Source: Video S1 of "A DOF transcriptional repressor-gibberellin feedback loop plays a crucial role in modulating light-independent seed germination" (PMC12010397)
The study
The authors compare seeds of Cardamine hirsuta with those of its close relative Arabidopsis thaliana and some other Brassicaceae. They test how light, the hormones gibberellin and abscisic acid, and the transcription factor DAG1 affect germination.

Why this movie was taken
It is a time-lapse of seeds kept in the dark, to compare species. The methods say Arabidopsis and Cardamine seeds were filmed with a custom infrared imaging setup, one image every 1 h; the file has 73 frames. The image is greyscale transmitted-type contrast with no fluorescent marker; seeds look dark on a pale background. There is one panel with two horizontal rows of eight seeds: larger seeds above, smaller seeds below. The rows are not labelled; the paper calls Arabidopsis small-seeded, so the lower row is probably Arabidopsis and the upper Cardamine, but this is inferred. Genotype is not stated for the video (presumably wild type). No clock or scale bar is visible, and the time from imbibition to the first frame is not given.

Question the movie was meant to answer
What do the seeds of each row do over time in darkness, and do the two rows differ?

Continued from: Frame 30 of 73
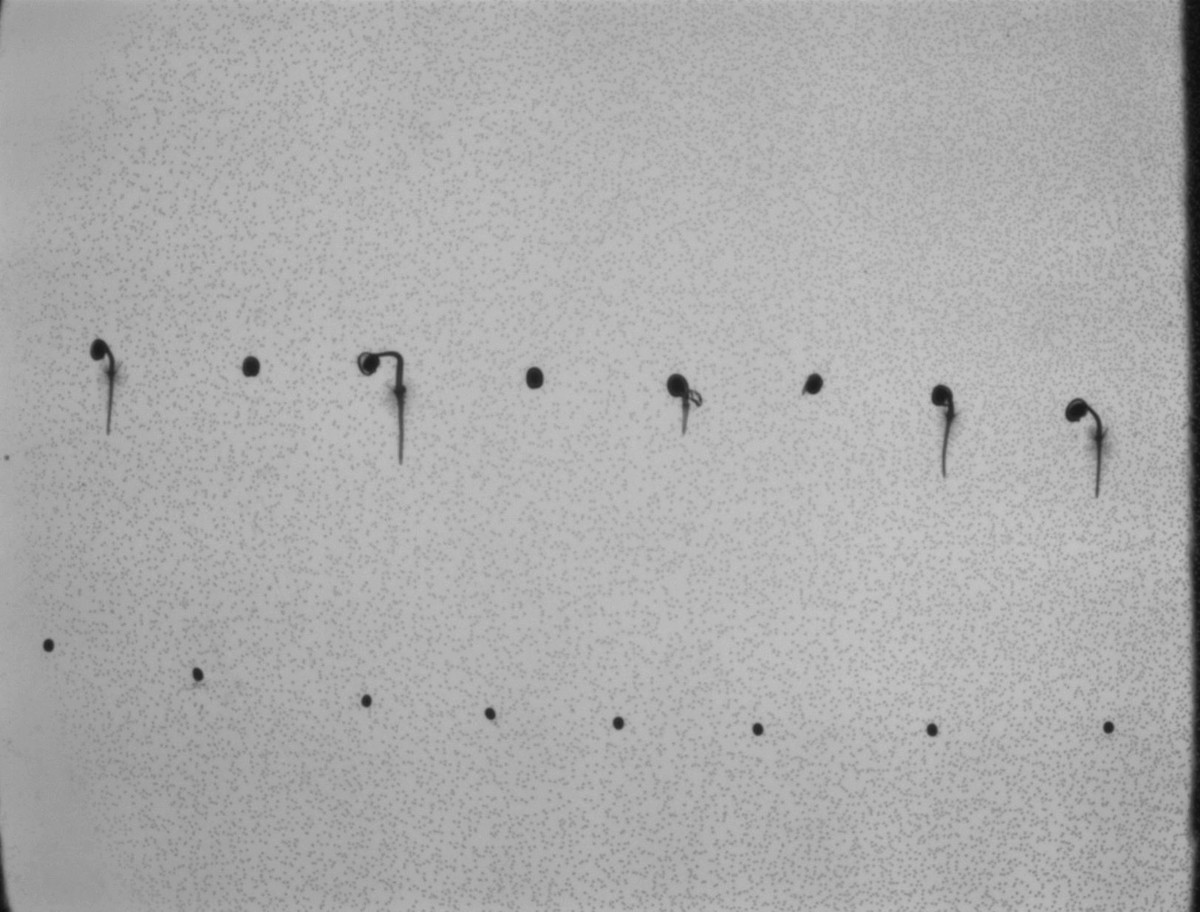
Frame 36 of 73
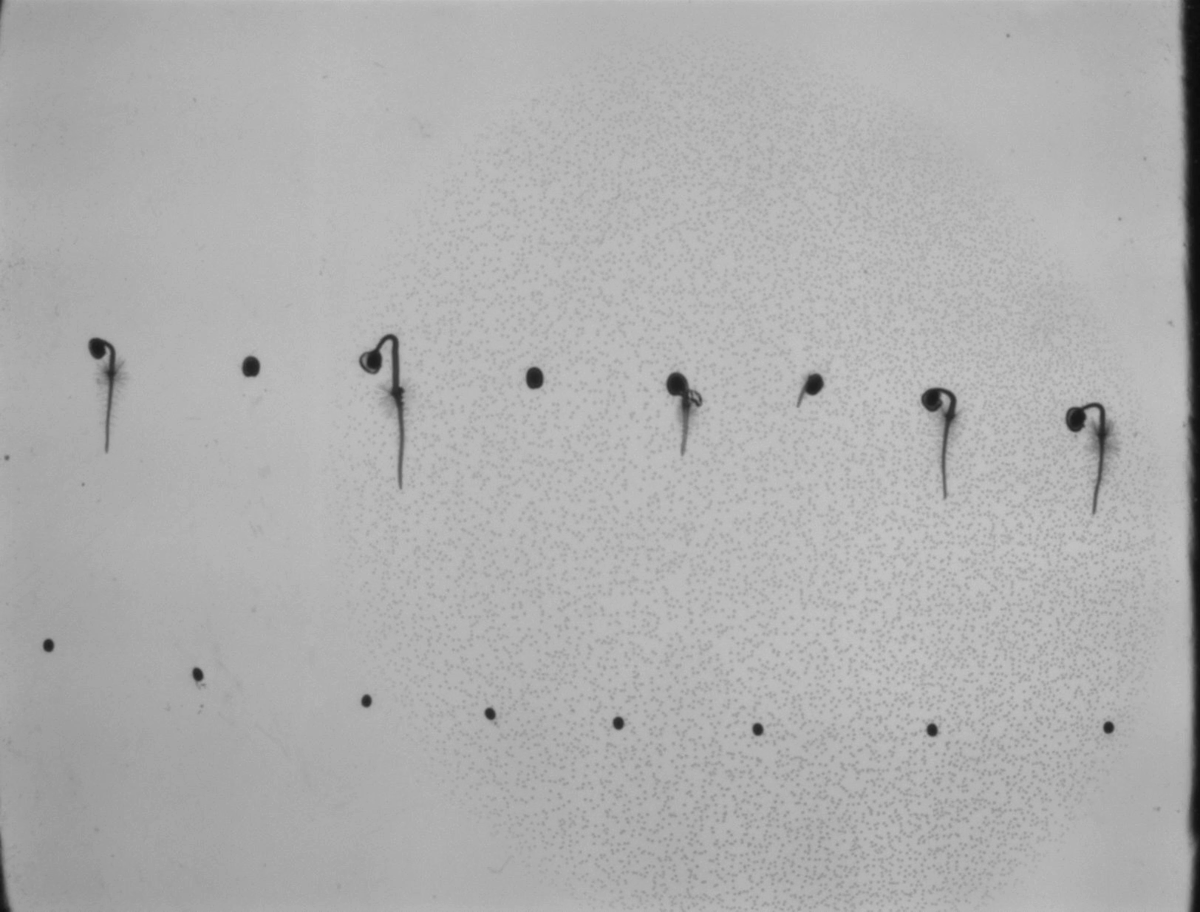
The older presumed Cardamine seedlings are taking on a dark-grown form: hypocotyls lift into hooks above anchored junctions while roots keep advancing downward. In the third, the hypocotyl now rises nearly straight from its collar before curving over, leaving the coat-bearing end hanging to one side; the eighth forms a similar arch and the first begins to bow out. In Arabidopsis, dark-active PIFs drive hypocotyl elongation, while auxin and ethylene make the inner side of the hook grow more slowly. Similar control is likely here, although a trapped coat could also help bend the axis. The third arch rises at an even pace, as expected of growth. The seventh differs: its axis springs out of the seed into an arch within one hour, about halfway through, so release from the coat or a slight disturbance probably added to growth there.

The fifth seedling's hairs are now distinct, supporting the tentative collar, and the sixth radicle lengthens slowly. The first, seventh and eighth roots advance about a quarter to a third more slowly than in the hours before droplets returned, and the third slightly so, which suggests a shared slowdown. The second and fourth seeds and all eight presumed Arabidopsis seeds remain closed, so later growth is widening the contrast without adding germinations.

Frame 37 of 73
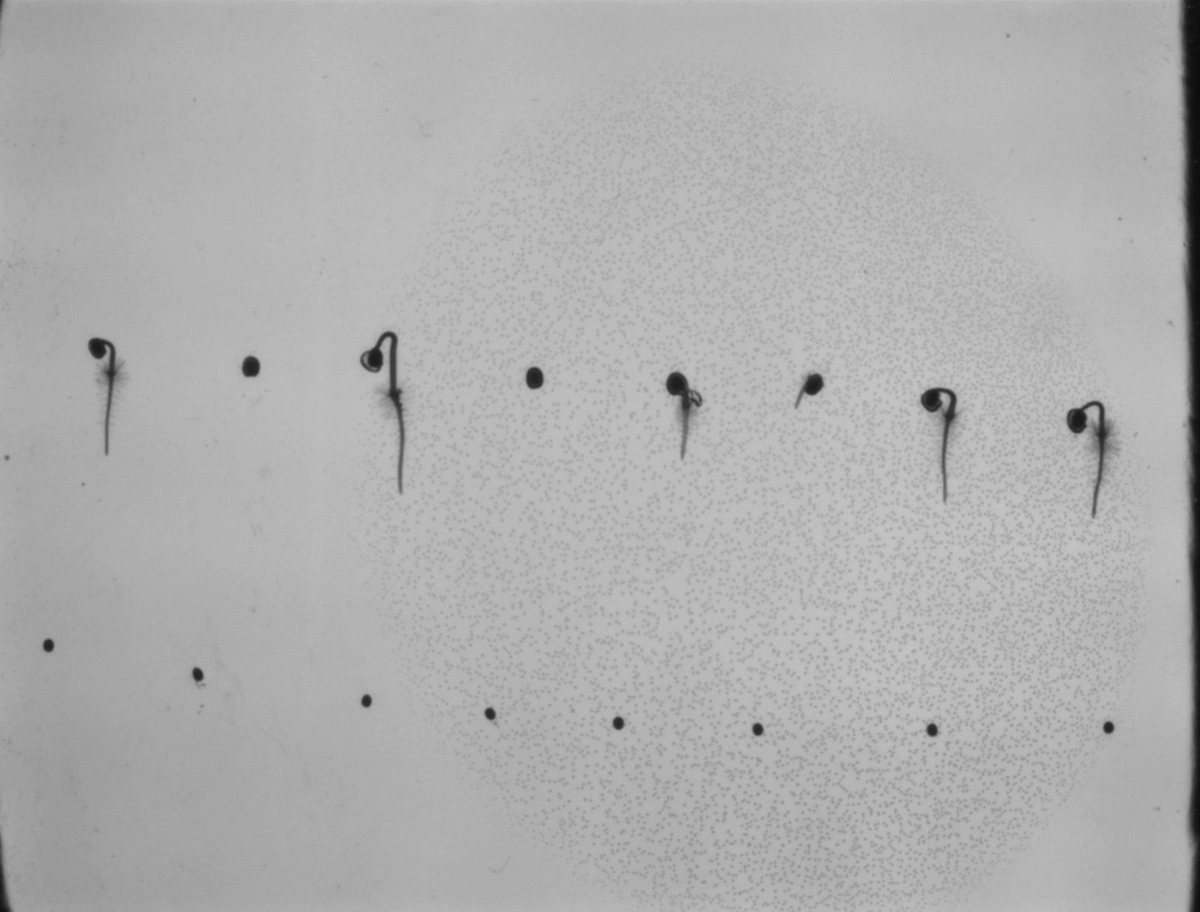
The germinated seedlings, presumed Cardamine, keep adding length at both ends, and no new seed ruptures this hour. All six root tips move slightly but consistently forward, the third most and the sixth least, as expected if cells behind the tips are still expanding by water uptake.

In the third seedling, the hypocotyl arch rises a little and the coat-bearing end draws closer to the stem, with a similar small shift in the eighth. Continued hypocotyl elongation with slight hook tightening would explain this, though one hour cannot exclude passive settling. The third seedling's hair-bearing junction also shifts slightly and the root just below it bows, so this anchor is probably compliant rather than rigid, a refinement of the "fixed" collar described earlier.

The second and fourth large seeds and all eight presumed Arabidopsis seeds remain closed, leaving germination at six of eight against none of eight.

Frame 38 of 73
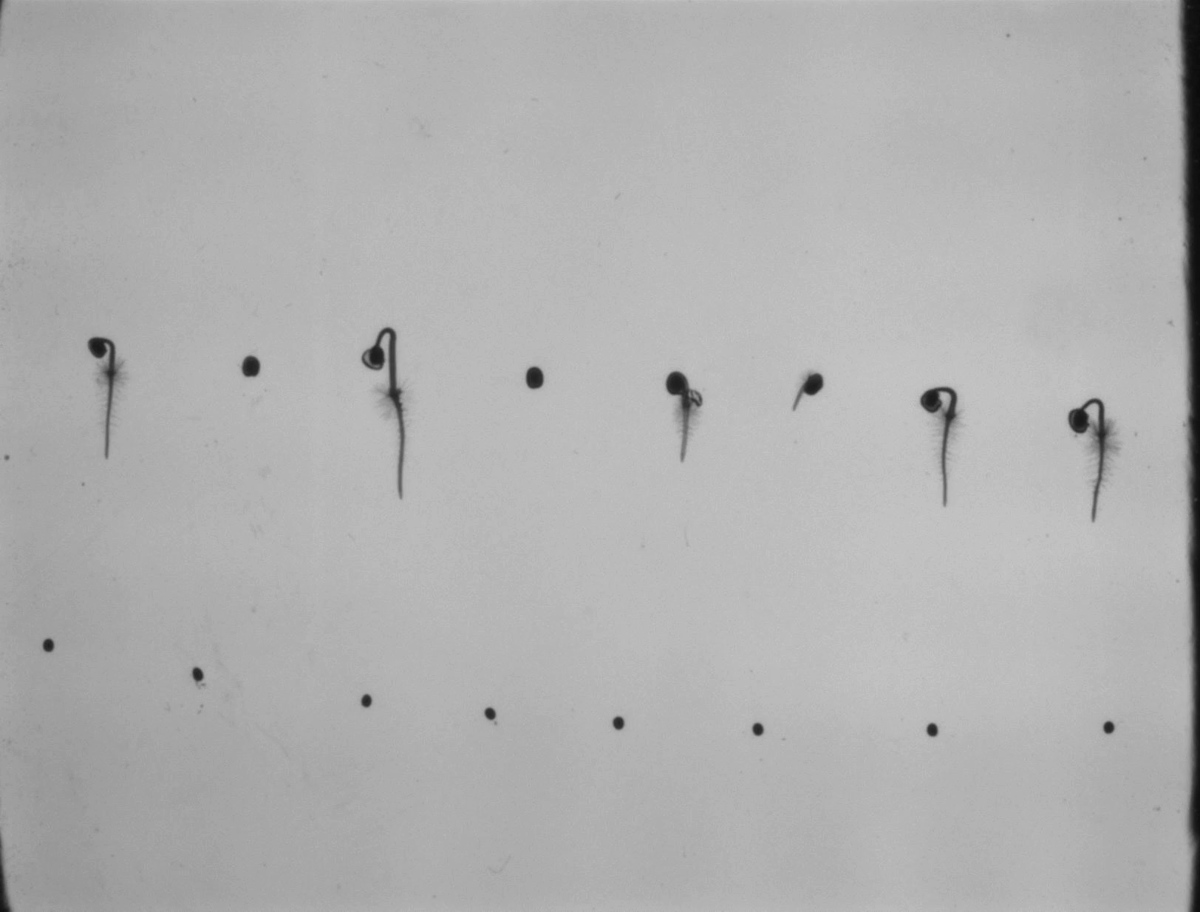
The presumed Cardamine roots now show a zoned organization. In the fifth, seventh and eighth seedlings, fine hairs line the root below the denser collet collar, while the tip stays bare. In Arabidopsis, hairs emerge as epidermal cells finish elongating, so the bare stretch probably contains the meristem and elongation zone that drive the tip forward. Clearing condensation makes these hairs easier to see, so they need not have formed within this hour.

Root tips advance slightly and by similar amounts in the first, third, fifth, seventh and eighth seedlings, and somewhat less in the sixth. The third hypocotyl's arch also rises a little, as does the eighth's. Both hooks stay closed, consistent with continued dark growth. The sixth seedling has faint fuzz where its radicle leaves the coat, probably the start of its own collet hairs.

With the view clear, the second and fourth large seeds and all eight presumed Arabidopsis seeds are still closed, so droplets were not hiding late emergence.

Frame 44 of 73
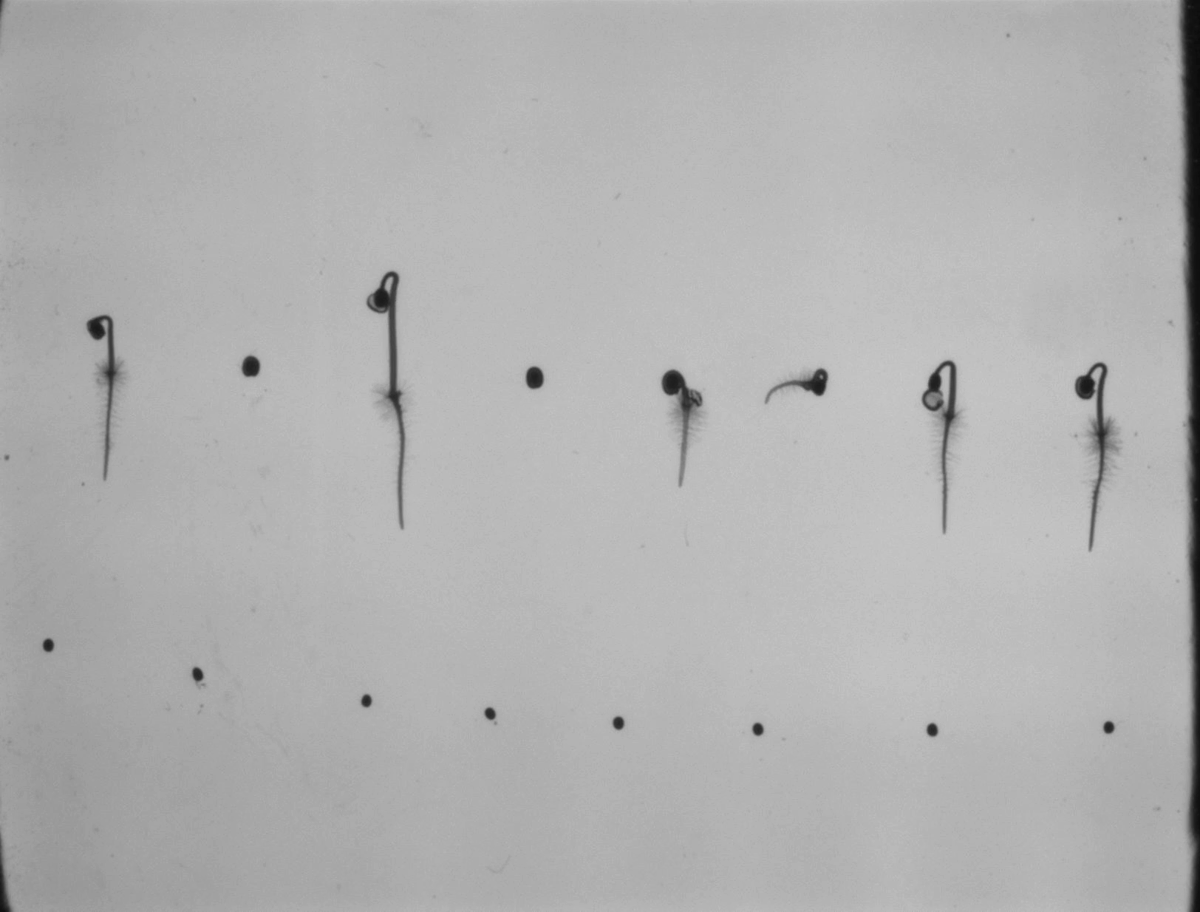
The germinated seedlings, presumed Cardamine, now put as much or more growth into the shoot axis as into the root. In the third, the hypocotyl speeds up from about a quarter to half a seed length per hour and gains nearly twice as much length as the root, while the hair-bearing junction barely moves. The first, seventh and eighth also accelerate and gain more equally at both ends. Their hooks stay closed, as expected in darkness, where Arabidopsis favours hypocotyl cell elongation to carry a protected shoot tip toward light. Because their roots also run slightly faster than in the preceding droplet-covered hours, a general release of growth, perhaps by warmth, may add to this developmental shift.

The seventh seedling's cotyledons are largely withdrawn from their coat, which becomes a pale, hollow shell below them over the last two to three hours. Continued hypocotyl elongation probably helps pull them free.

The sixth axis lengthens and grows hairs. It swings toward horizontal as its seed end turns, but its tip curves downward, suggesting gravitropic growth.

The second and fourth large seeds and all eight presumed Arabidopsis seeds stay closed, showing continued restraint or dormancy, though viability is untested.

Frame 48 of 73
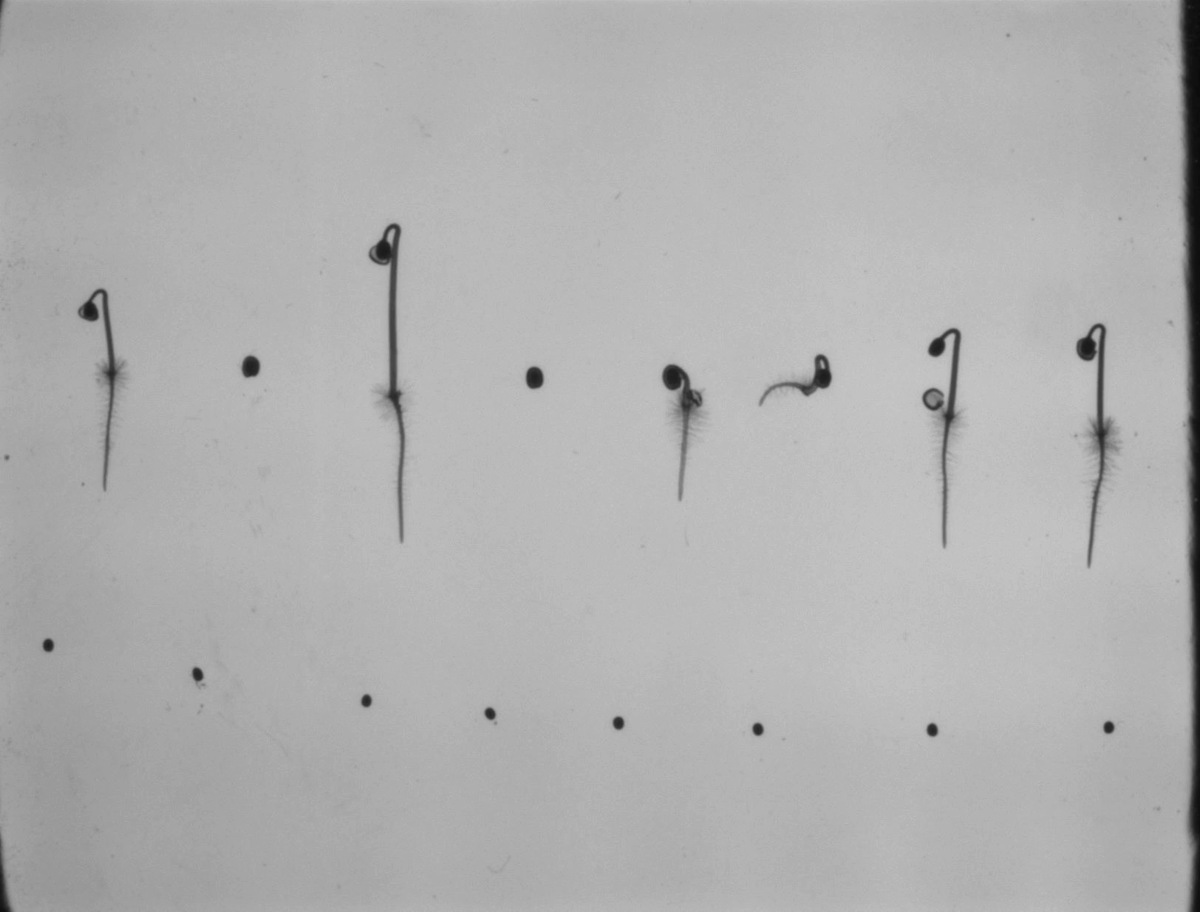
Shoot growth now dominates in the older presumed Cardamine seedlings. The third hypocotyl rises steadily, gaining between three and four times as much length as its root, and in the first, seventh and eighth the shoot also gains at least twice as much as the root. Their hair-bearing junctions barely move, so most of the new height must come from hypocotyl cells expanding above them. Roots still advance, but more slowly, as expected of dark-grown seedlings investing seed reserves in reaching light.

The seventh seedling's cotyledons come completely free within the first hour, leaving the empty coat beside the junction. The hook persists for the next three hours, although it loosens slightly, so a trapped coat is not needed to maintain the bend; active differential growth is the likelier cause.

The sixth hypocotyl pushes up a tight loop while its root creeps sideways, and the fifth grows mainly by its root. The second and fourth large seeds and all eight presumed Arabidopsis seeds remain closed.

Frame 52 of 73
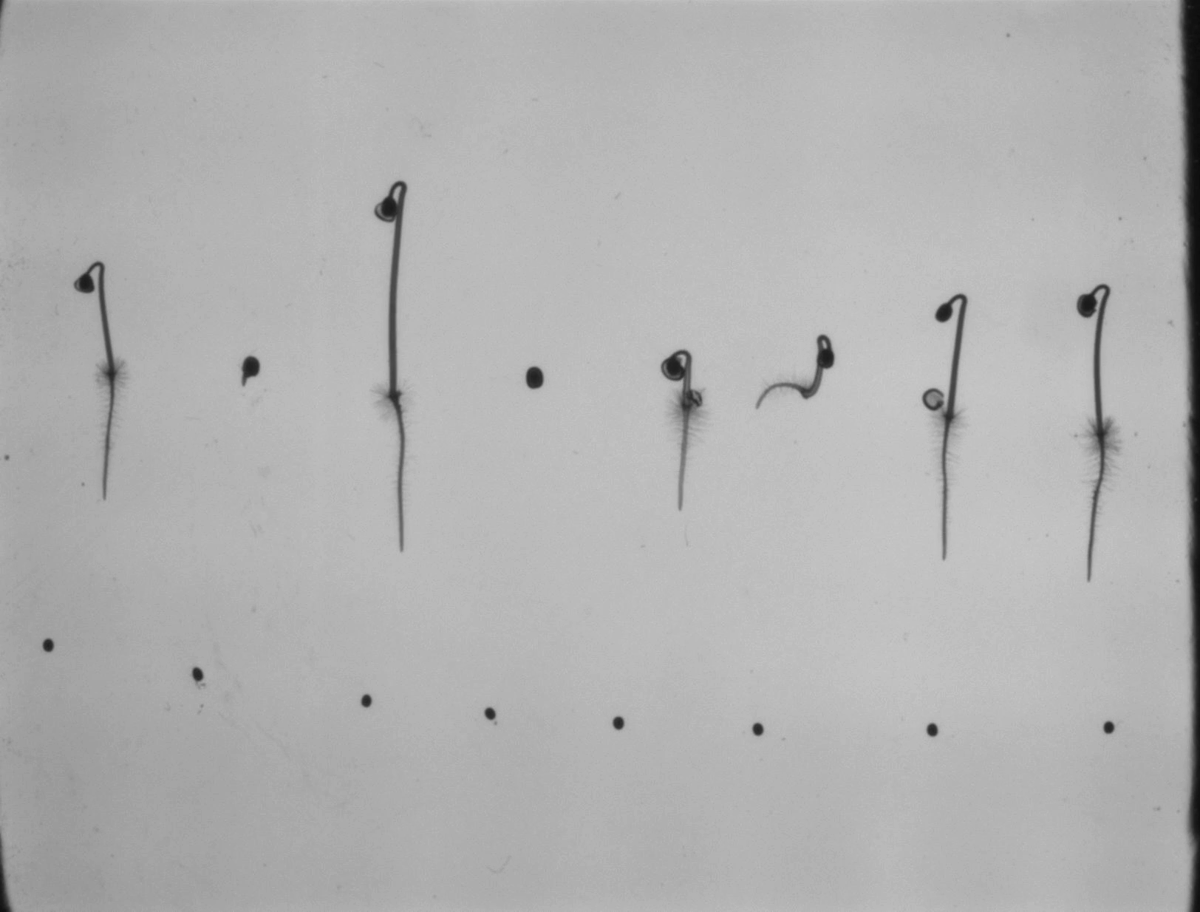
The second seed has finally broken its coverings, taking presumed Cardamine germination to seven of eight. A tiny tip appears at its lower end within the first hour and lengthens into a short, distinct peg by the end. This embryo was therefore viable and restrained rather than dead. Its endosperm resistance or hormone balance probably crossed the rupture threshold about two days after the third seed's, so long closure in the dark does not prove a permanent block. That caution also applies to the fourth large seed and all eight presumed Arabidopsis seeds, which remain closed.

In the fifth seedling, hypocotyl growth now overtakes root growth: the axis lifts the coat and straightens below a clear hook. The sixth hypocotyl also rises while its root barely advances. In the first, third, seventh and eighth, shoots gain roughly three to five times as much as roots, with hooks still closed. This sequence suggests that each seedling, whatever its germination time, establishes its root before its main hypocotyl growth.

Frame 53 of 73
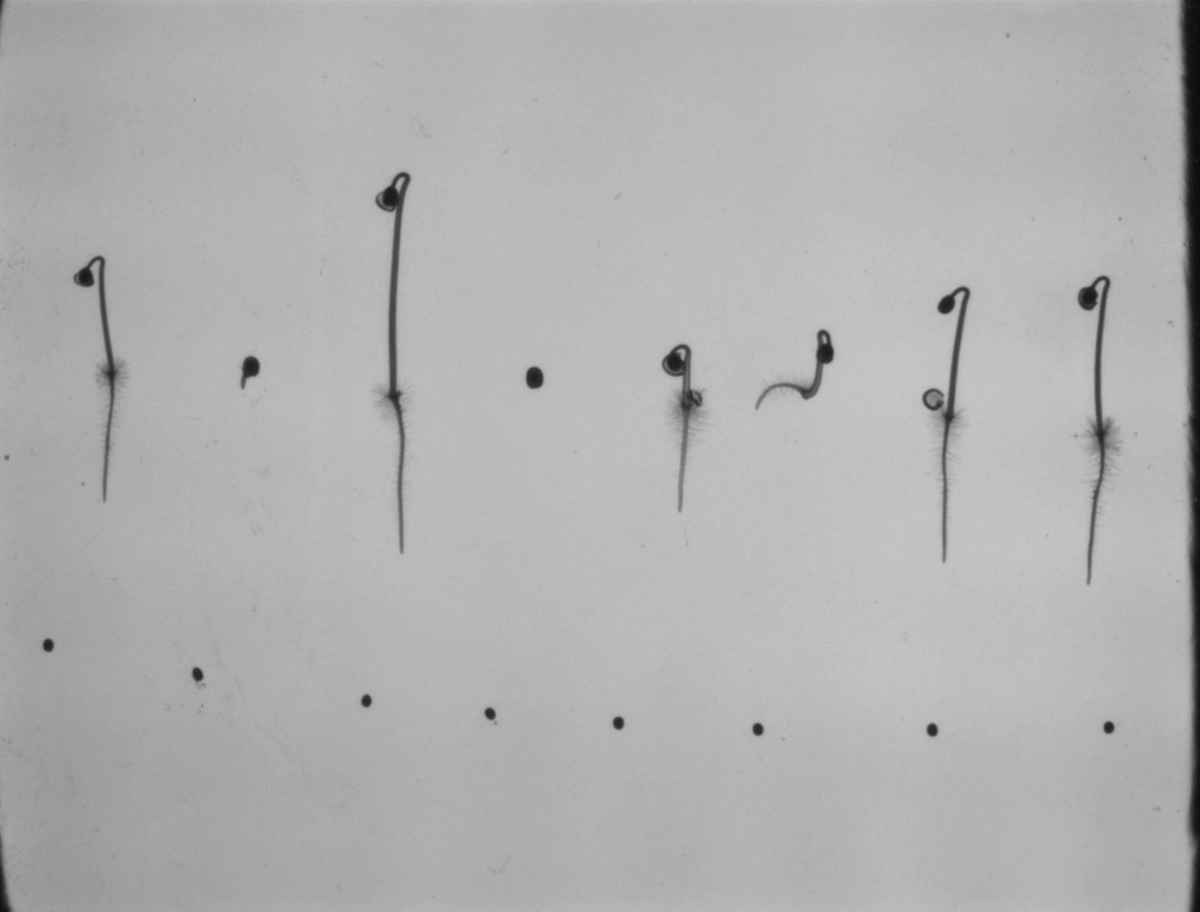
The hypocotyls of the presumed Cardamine seedlings keep elongating while their hooks are carried upward almost unchanged. In the first, third, seventh and eighth, the hook and the cotyledon end rise together by a similar small step, while the hair-bearing junctions stay put. The new length is therefore being added to the stem between junction and hook, not gained by unfolding the bend. In Arabidopsis, a hook persists in this way because cells leaving the bend straighten as others enter it. That is probably happening here, though single cells are not resolvable. Root tips advance only slightly, continuing the bias toward shoot growth.

The fifth and sixth hypocotyls also rise, with little root gain. The second seed's radicle lengthens slightly, supporting true emergence followed by slow early growth. The fourth large seed and all eight presumed Arabidopsis seeds remain closed, leaving the count at seven of eight against none.

